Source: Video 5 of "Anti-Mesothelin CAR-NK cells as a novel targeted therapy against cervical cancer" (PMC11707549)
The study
The authors equip natural killer (NK) cells, the NK-92 line and primary cells, with a receptor (CAR) directed against the surface protein Mesothelin, and test them on human cervical cancer cells in flat culture and in 3D spheroids.

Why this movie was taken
The colours match the mixed-spheroid assay. SiHa cells that carry Mesothelin express mCherry (red); SiHa cells with Mesothelin knocked out express BFP (blue). 500 of each were seeded per round-bottom well and left 3-5 days to form a spheroid. In this assay spheroids were filmed with anti-Mesothelin CAR-NK-92, truncated-CAR (control) NK-92 or unmodified NK-92 cells at 5 effectors per target. Which condition this file shows, or whether it is an untreated spheroid, is not stated. Added effector cells have no assigned colour here. Single panel, automated live-cell fluorescence imaging, one image every 4 h; printed clock 00:00 to 72:00 (hours). Scale bar 100 µm.

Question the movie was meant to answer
How do the size, shape and compactness of the spheroid, and its red and blue signals, each behave over three days?

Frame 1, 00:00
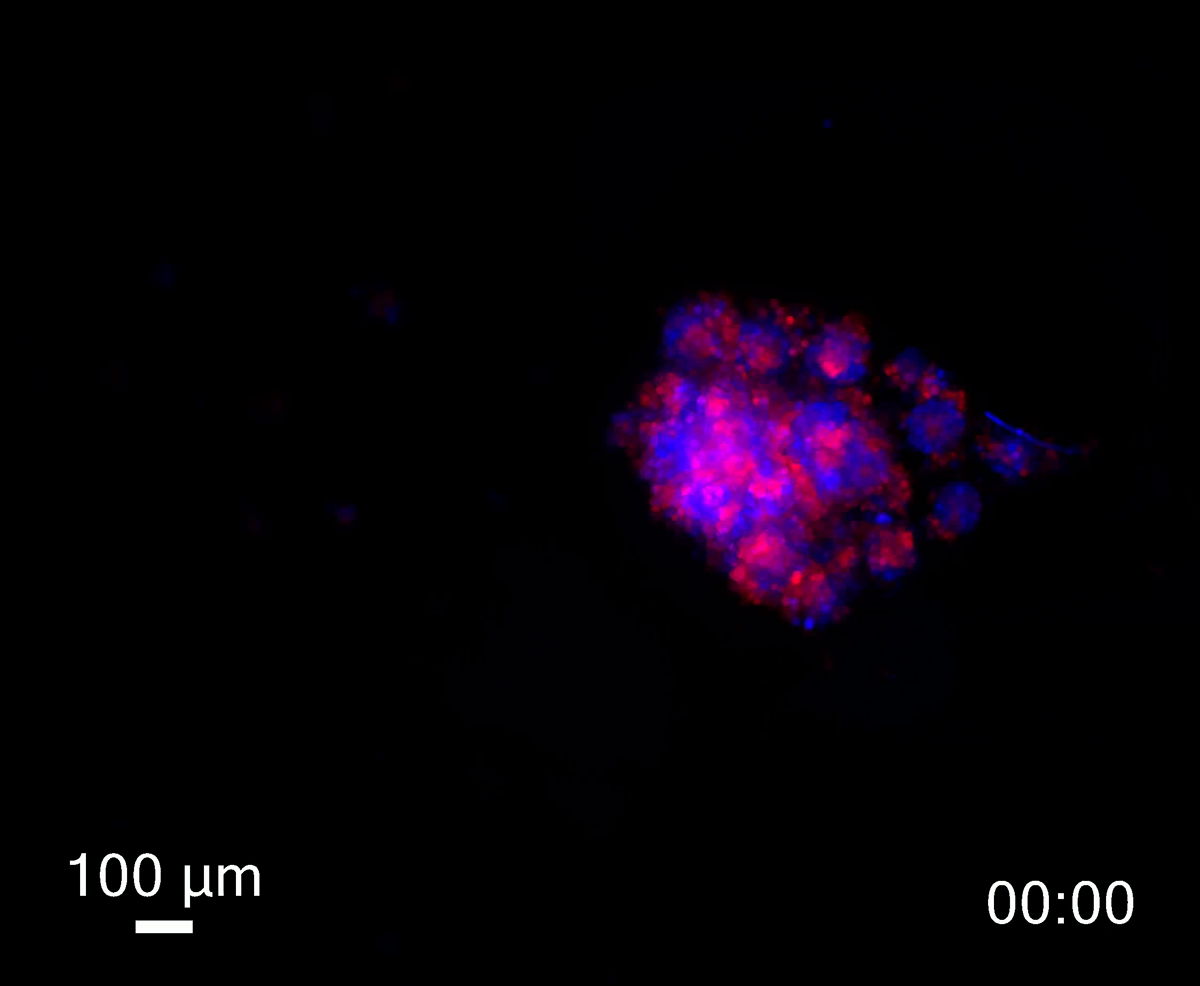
SiHa cervical carcinoma cells have gathered into a mixed three-dimensional aggregate held together by cell-cell adhesion. Its mCherry cells carry Mesothelin and its BFP cells lack it, so the knockouts serve as an internal control. In other work, a CAR-NK cell that binds its antigen forms a synapse and releases perforin and granzymes, which drive the target into apoptosis. NK-92 cells also kill through their native activating receptors, without the CAR. Antigen-directed killing should therefore remove mCherry cells first. Loss of both populations would suggest native or bystander killing, and growth of both would suggest little effective attack. The condition is not stated and effectors have no assigned signal, so their presence cannot be judged here.

At the start the tumour cells have not merged into one smooth sphere. They form a lobed mass roughly 500-600 µm across, with several rounded nodules of about 100 µm at its edge, some apparently detached. Both populations are abundant and intermingled, though mCherry cells cluster in patches and as small grains around the nodules, while some nodules are mostly BFP. The grains may be loosely attached cells or shed fragments. The strong overlap at the centre probably reflects cells stacked in depth, not cells expressing both proteins.

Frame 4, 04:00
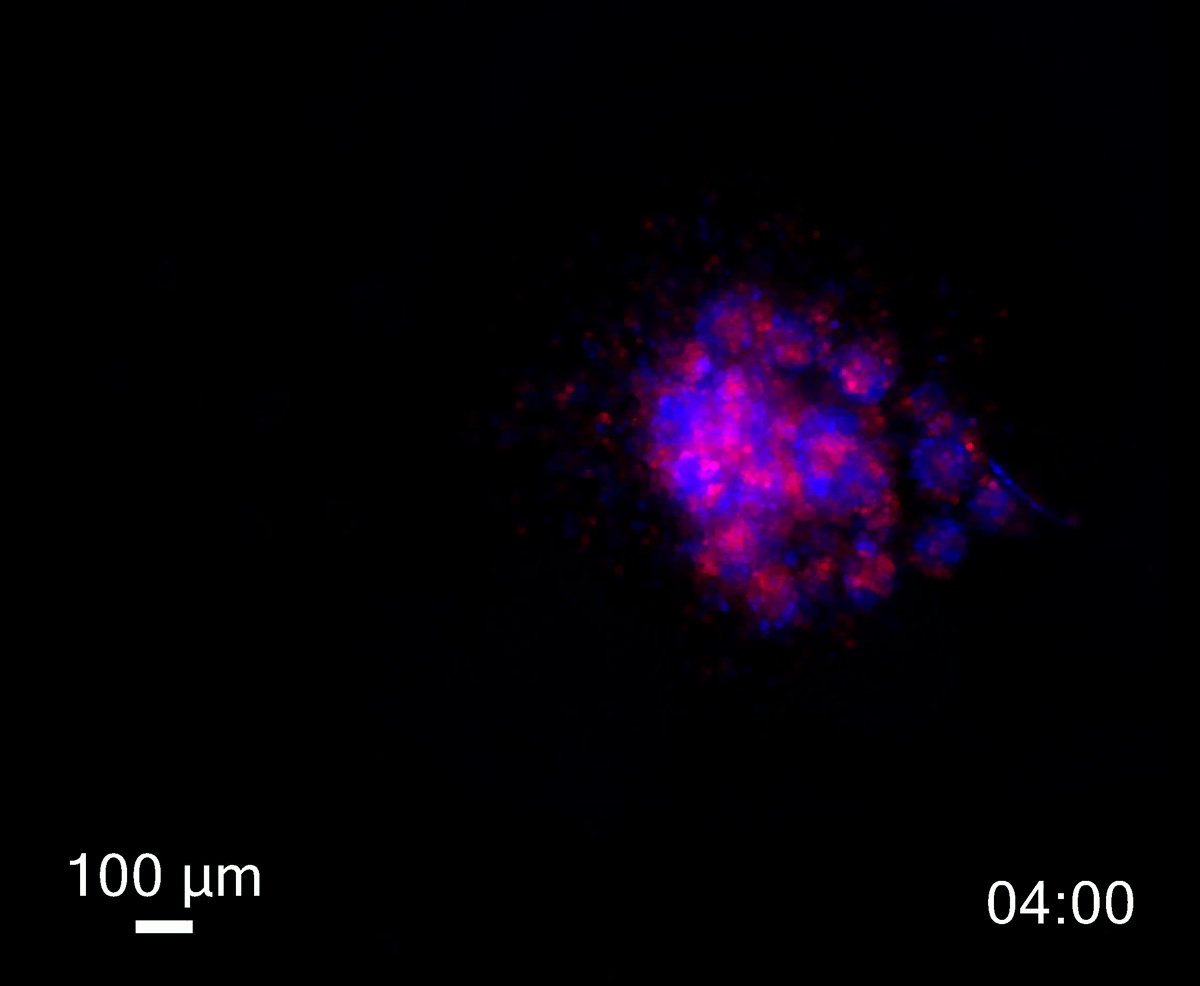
The aggregate has been disturbed and has shed cells from its surface while its core holds together. Over four hours the tumour cells' once sharp margin has frayed, and a halo of separate dots, about the size of single cells or smaller, reaches up to about 250 µm beyond it, mainly on the side away from the detached nodules. The halo holds mCherry and BFP in nearly the same proportion as the whole aggregate, so the shedding is not Mesothelin-selective.

SiHa cells would have to crawl unusually fast to spread this far, so the dots are more likely detached cells or apoptotic fragments, possibly carried outward by motile, unlabelled effectors. The whole aggregate has also turned by roughly 14 degrees, and the outermost nodule now lies about 35 µm nearer its large neighbour. A turn of the entire body suggests something moved the well's contents, perhaps an addition of medium or effectors, and this could have shaken loose weakly attached cells. NK attack at the exposed rim would also fit the fraying, but nothing here reports killing. Total BFP signal is slightly higher and mCherry slightly lower than at the start, a small shift that focus could explain, and both populations remain abundant.

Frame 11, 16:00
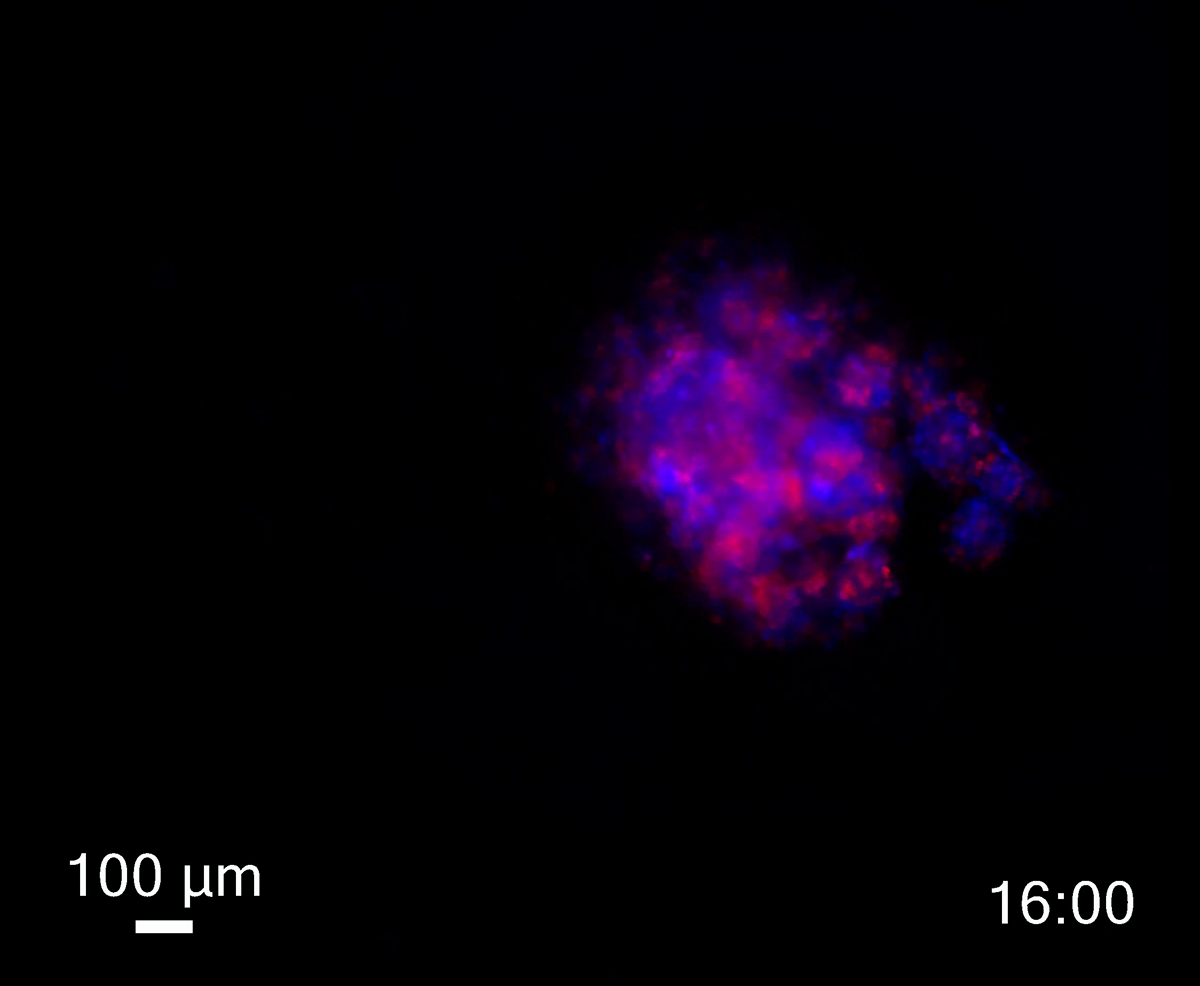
The aggregate is loosening and broadening while its scattered halo closes in. The reach of the dots shrinks from roughly 160-210 µm at 8 h to about 75-120 µm at 16 h, and a denser, soft-edged fringe of mCherry and BFP cells builds against the main mass, which widens by about 50 µm. The outward shedding has therefore not continued. Detached cells probably settled back down the round-bottom well and re-adhered, or were gathered by unlabelled effectors; some may instead have died and faded.

The core has lost its brightest overlapping signal, yet over the whole aggregate mCherry holds steady and BFP rises slightly, so cells spreading into a thinner pile, with some softening from focus, explain the dimming better than a general loss of tumour cells. The upper core looks more BFP-rich, but this is a local shift, with mCherry patches persisting elsewhere and in the nodules, so Mesothelin-selective killing is not established. Most nodules keep their identity, suggesting strong local adhesion. One BFP-rich satellite has moved away from the main mass but toward the outermost nodule, and the two now almost touch, an early step toward joining.

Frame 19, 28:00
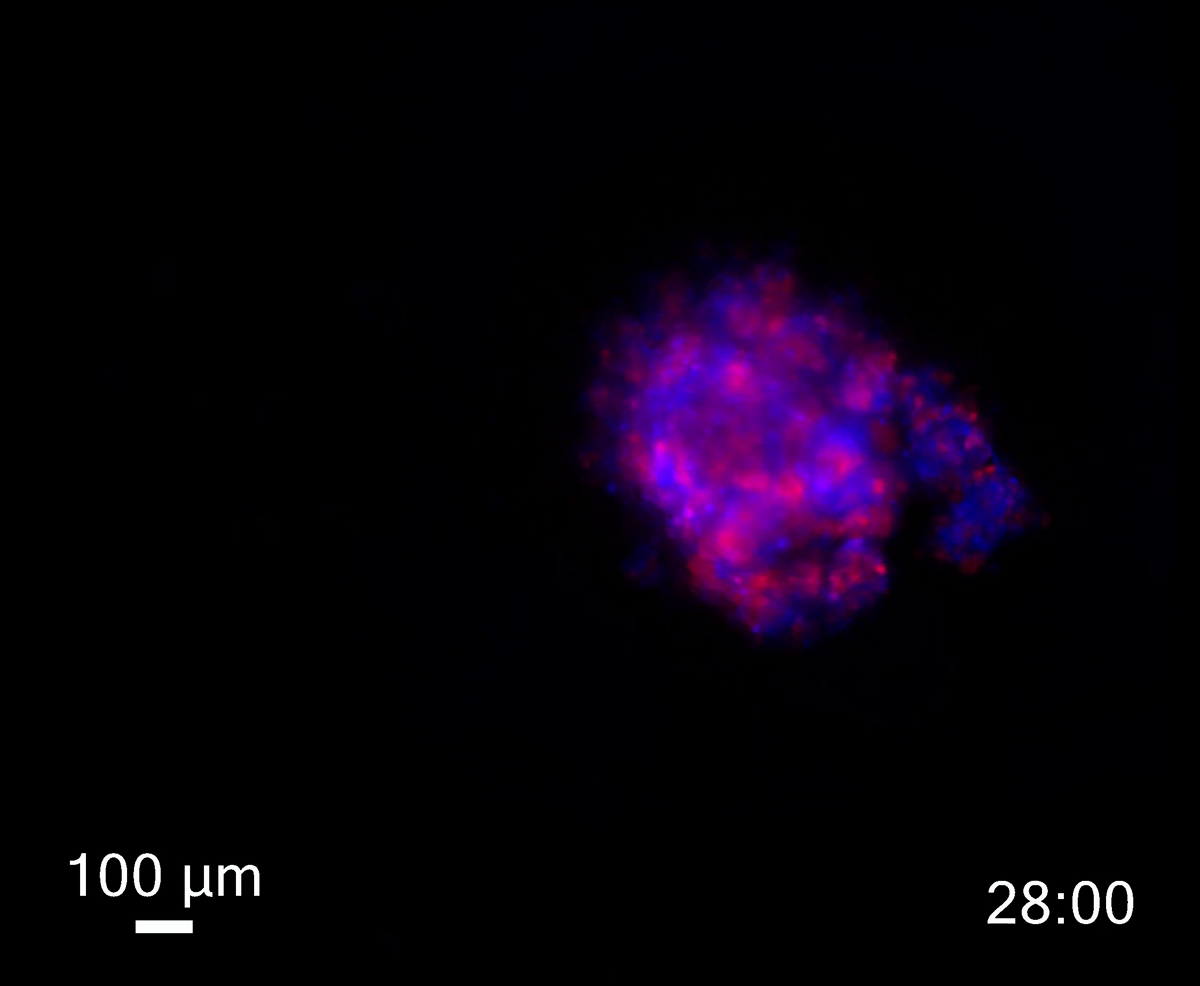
The tumour aggregate is now consolidating rather than coming apart. The BFP-rich satellite completes its approach to the outermost nodule: the two touch by about 20 h, their centres about 20 µm closer than at 16 h, and by 28 h the gap between them has closed into one continuous lobe. Nodules along the near edge of the main mass also lose their outlines as they blend into it, while its faint outer fringe draws in by roughly 20-30 µm. Such slow fusion and rounding probably reflects live cells enlarging their adhesive contacts and pulling with actomyosin, as in other tumour spheroids. Settling down the curved well could help bring the pieces together.

Both reporters are also gaining signal: mCherry and BFP each rise by about 15% over these 12 h while the footprint hardly widens. This fits cells dividing into a thicker, denser pile, although each cell may also be accumulating more fluorescent protein. The upper core again shows mixed signal, so the earlier hint of mCherry loss there is not supported. The matched rise argues against Mesothelin-selective killing through 28 h, although modest killing outpaced by division, or unlabelled effectors inside, cannot be excluded.

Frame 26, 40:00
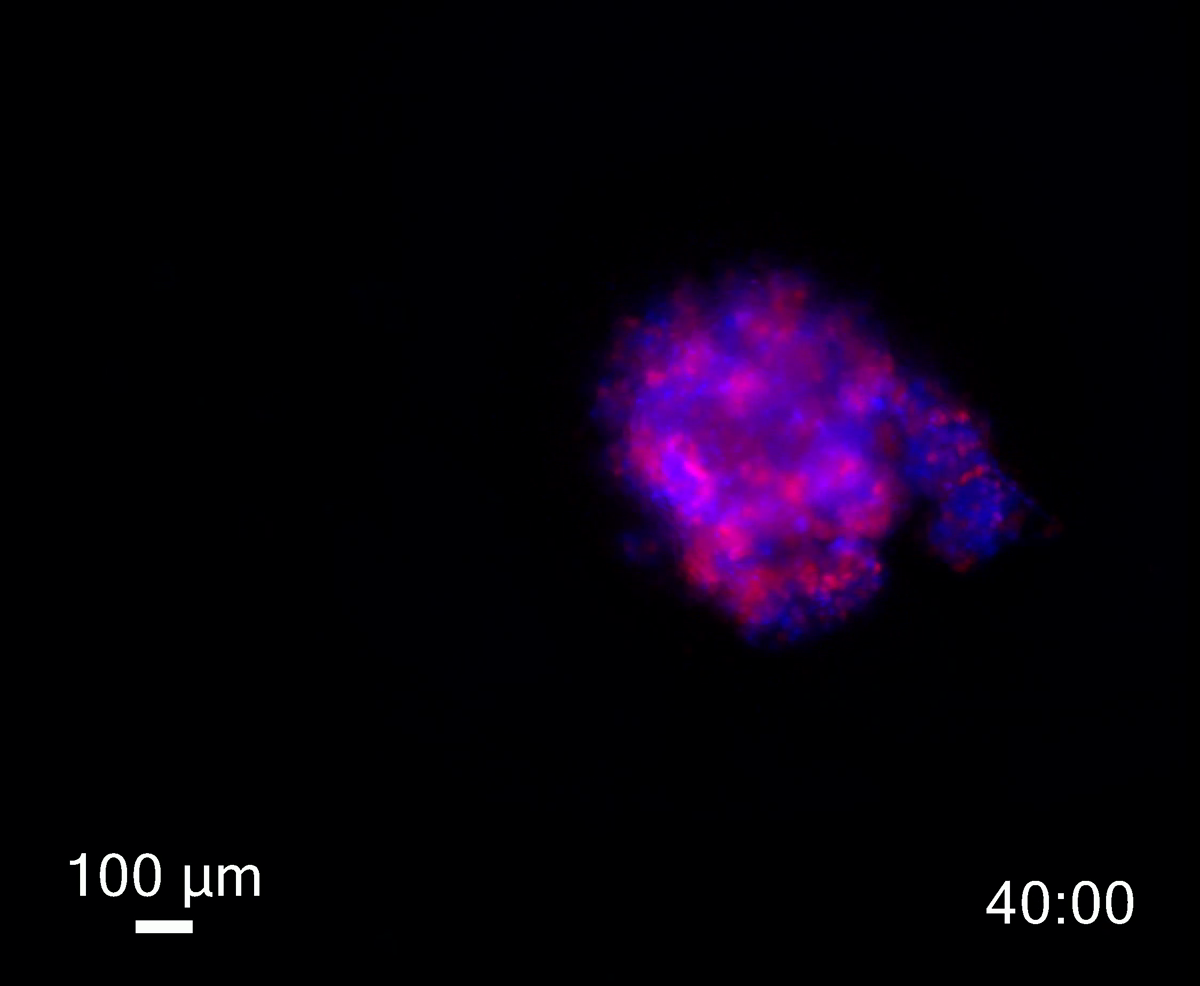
The tumour cells continue to knit the aggregate into one body. By 32 h the upper end of the outer double lobe is bridging to the main mass, and by 40 h mixed mCherry and BFP cells fill much of the gap there, while the notch below stays open. The nodule at the base also loses the cleft beside it by about 36 h. New contacts that spread from a first point of touch, like a closing zip, suggest live, adhesive cells, probably helped by actomyosin tension.

The main mass tightens only slightly, most of its loose margin drawing in by perhaps 10-20 µm, so its footprint stays almost constant. Within it, mCherry and BFP signals each climb by a further 13-14%, which suggests both populations are still growing by packing and stacking cells rather than spreading outward. The side patch of overlapping signal brightens and rounds up, consistent with deeper stacking, though focus may contribute. The outer lobe remains BFP-rich, but it was so from the start and its balance of the two reporters has not shifted. Neither population shows net loss, so any attack is weak or outpaced by division.

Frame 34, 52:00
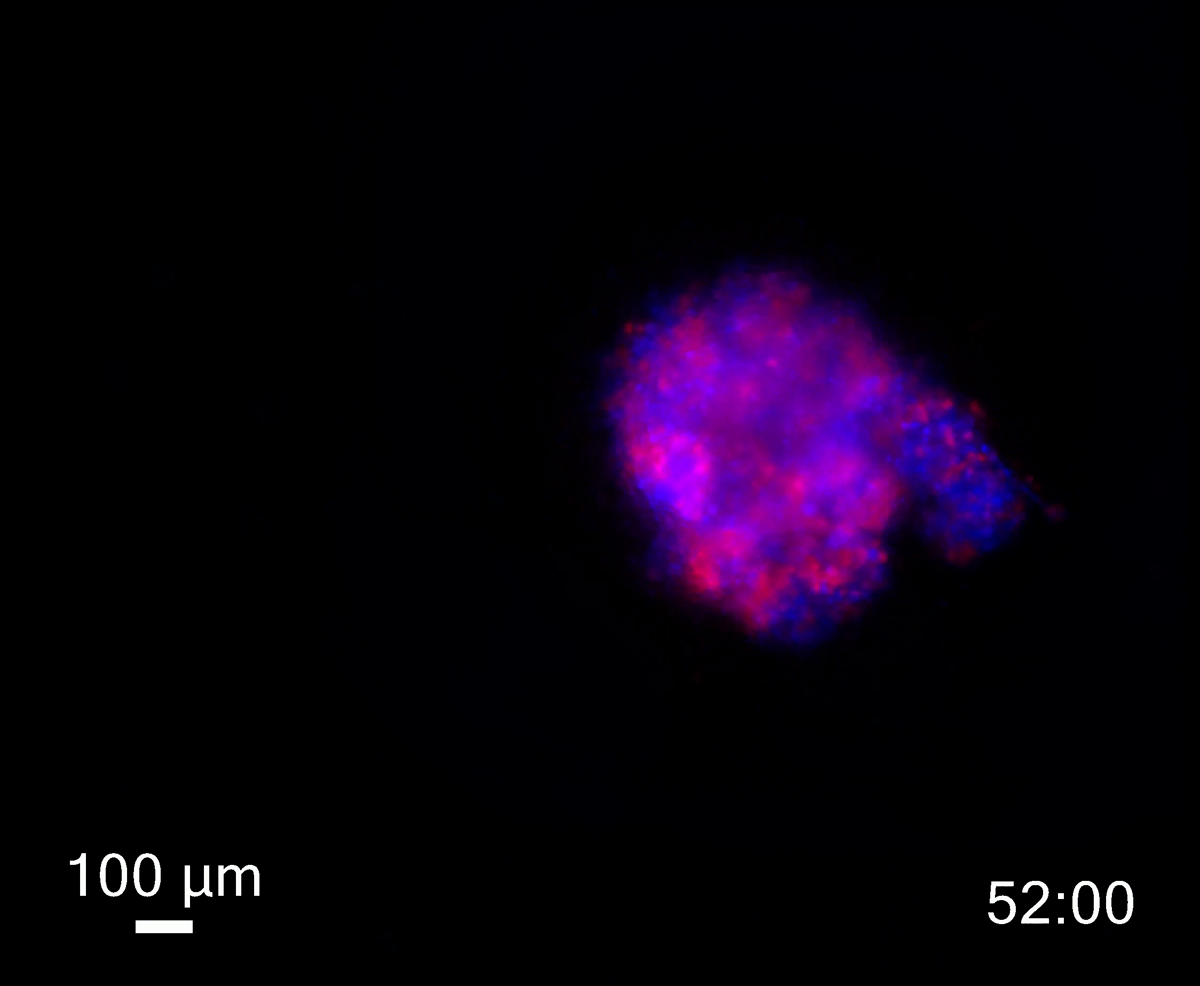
The tumour cells are still slowly compacting the aggregate, now mostly by strengthening joins they had already made. Cells fill in the bridge to the outer lobe, so its upper margin runs almost continuously into the main mass, while the notch below stays open. On the opposite flank, a small BFP-rich cluster that stood apart at 40 h is absorbed into the margin by 52 h, and the loose fringe above it draws in by roughly 10-20 µm. This gradual smoothing fits continued adhesion and cortical tension in living cells.

Fusion is not the same as mixing: a thin row of mCherry cells still marks the old seam between the outer lobe's two nodules, so cells there have probably exchanged few neighbours. The bright side patch broadens and the core blurs, which may reflect deeper stacking, or focus. mCherry and BFP signals each rise by another tenth over 12 h, keeping their ratio while the footprint hardly grows. With no renewed shedding, this points to two populations growing side by side, so Mesothelin-selective killing remains unsupported, though slow death inside the mass could be hidden.

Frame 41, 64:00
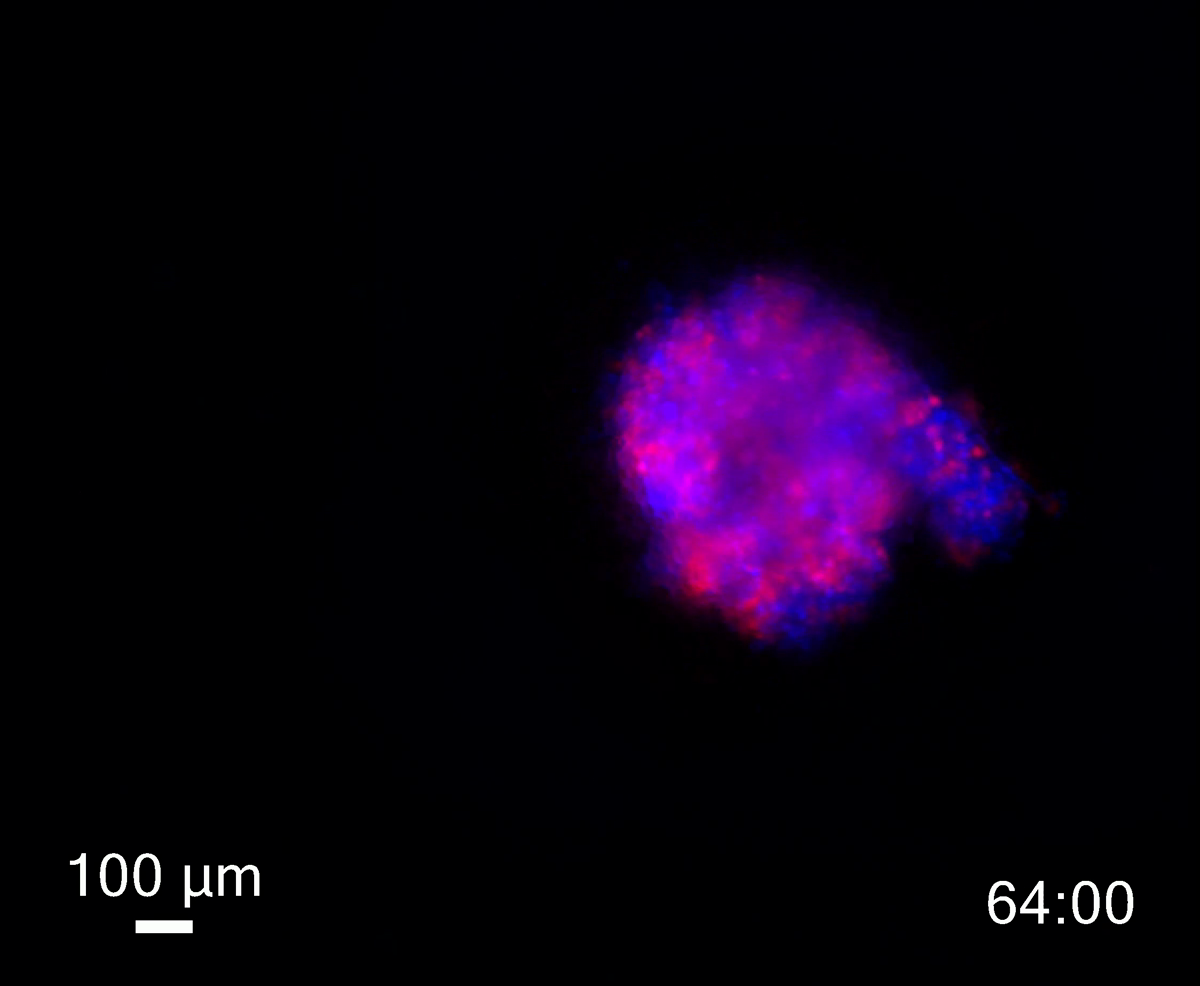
The aggregate has nearly stopped changing shape, while its tumour cells keep rearranging and apparently multiplying within it. Its outline, the broad join to the outer lobe and the open notch below barely change over 12 h, so compaction has slowed well short of a sphere. Adhesion and cortical tension may be close to balance, or dense packing may resist further rounding; SiHa cells also made flattened rather than compact spheroids in another study (PMC11640617). Within this nearly fixed outline, mCherry and BFP signals each rise by about a tenth.

On the flank, the ring-like patch of overlapping signal gradually blends into its surroundings, suggesting local cell movement, though focus may contribute. In the outer lobe, the row of mCherry cells along the old seam breaks into a few separate bright spots by 60-64 h. Those cells have probably moved among their BFP neighbours rather than died: mCherry in the lobe as a whole increases by about 16%, in step with its BFP, so the share of Mesothelin-bearing cells there is unchanged. The seam was therefore less stable than it looked, but its break-up is no sign of Mesothelin-selective killing.

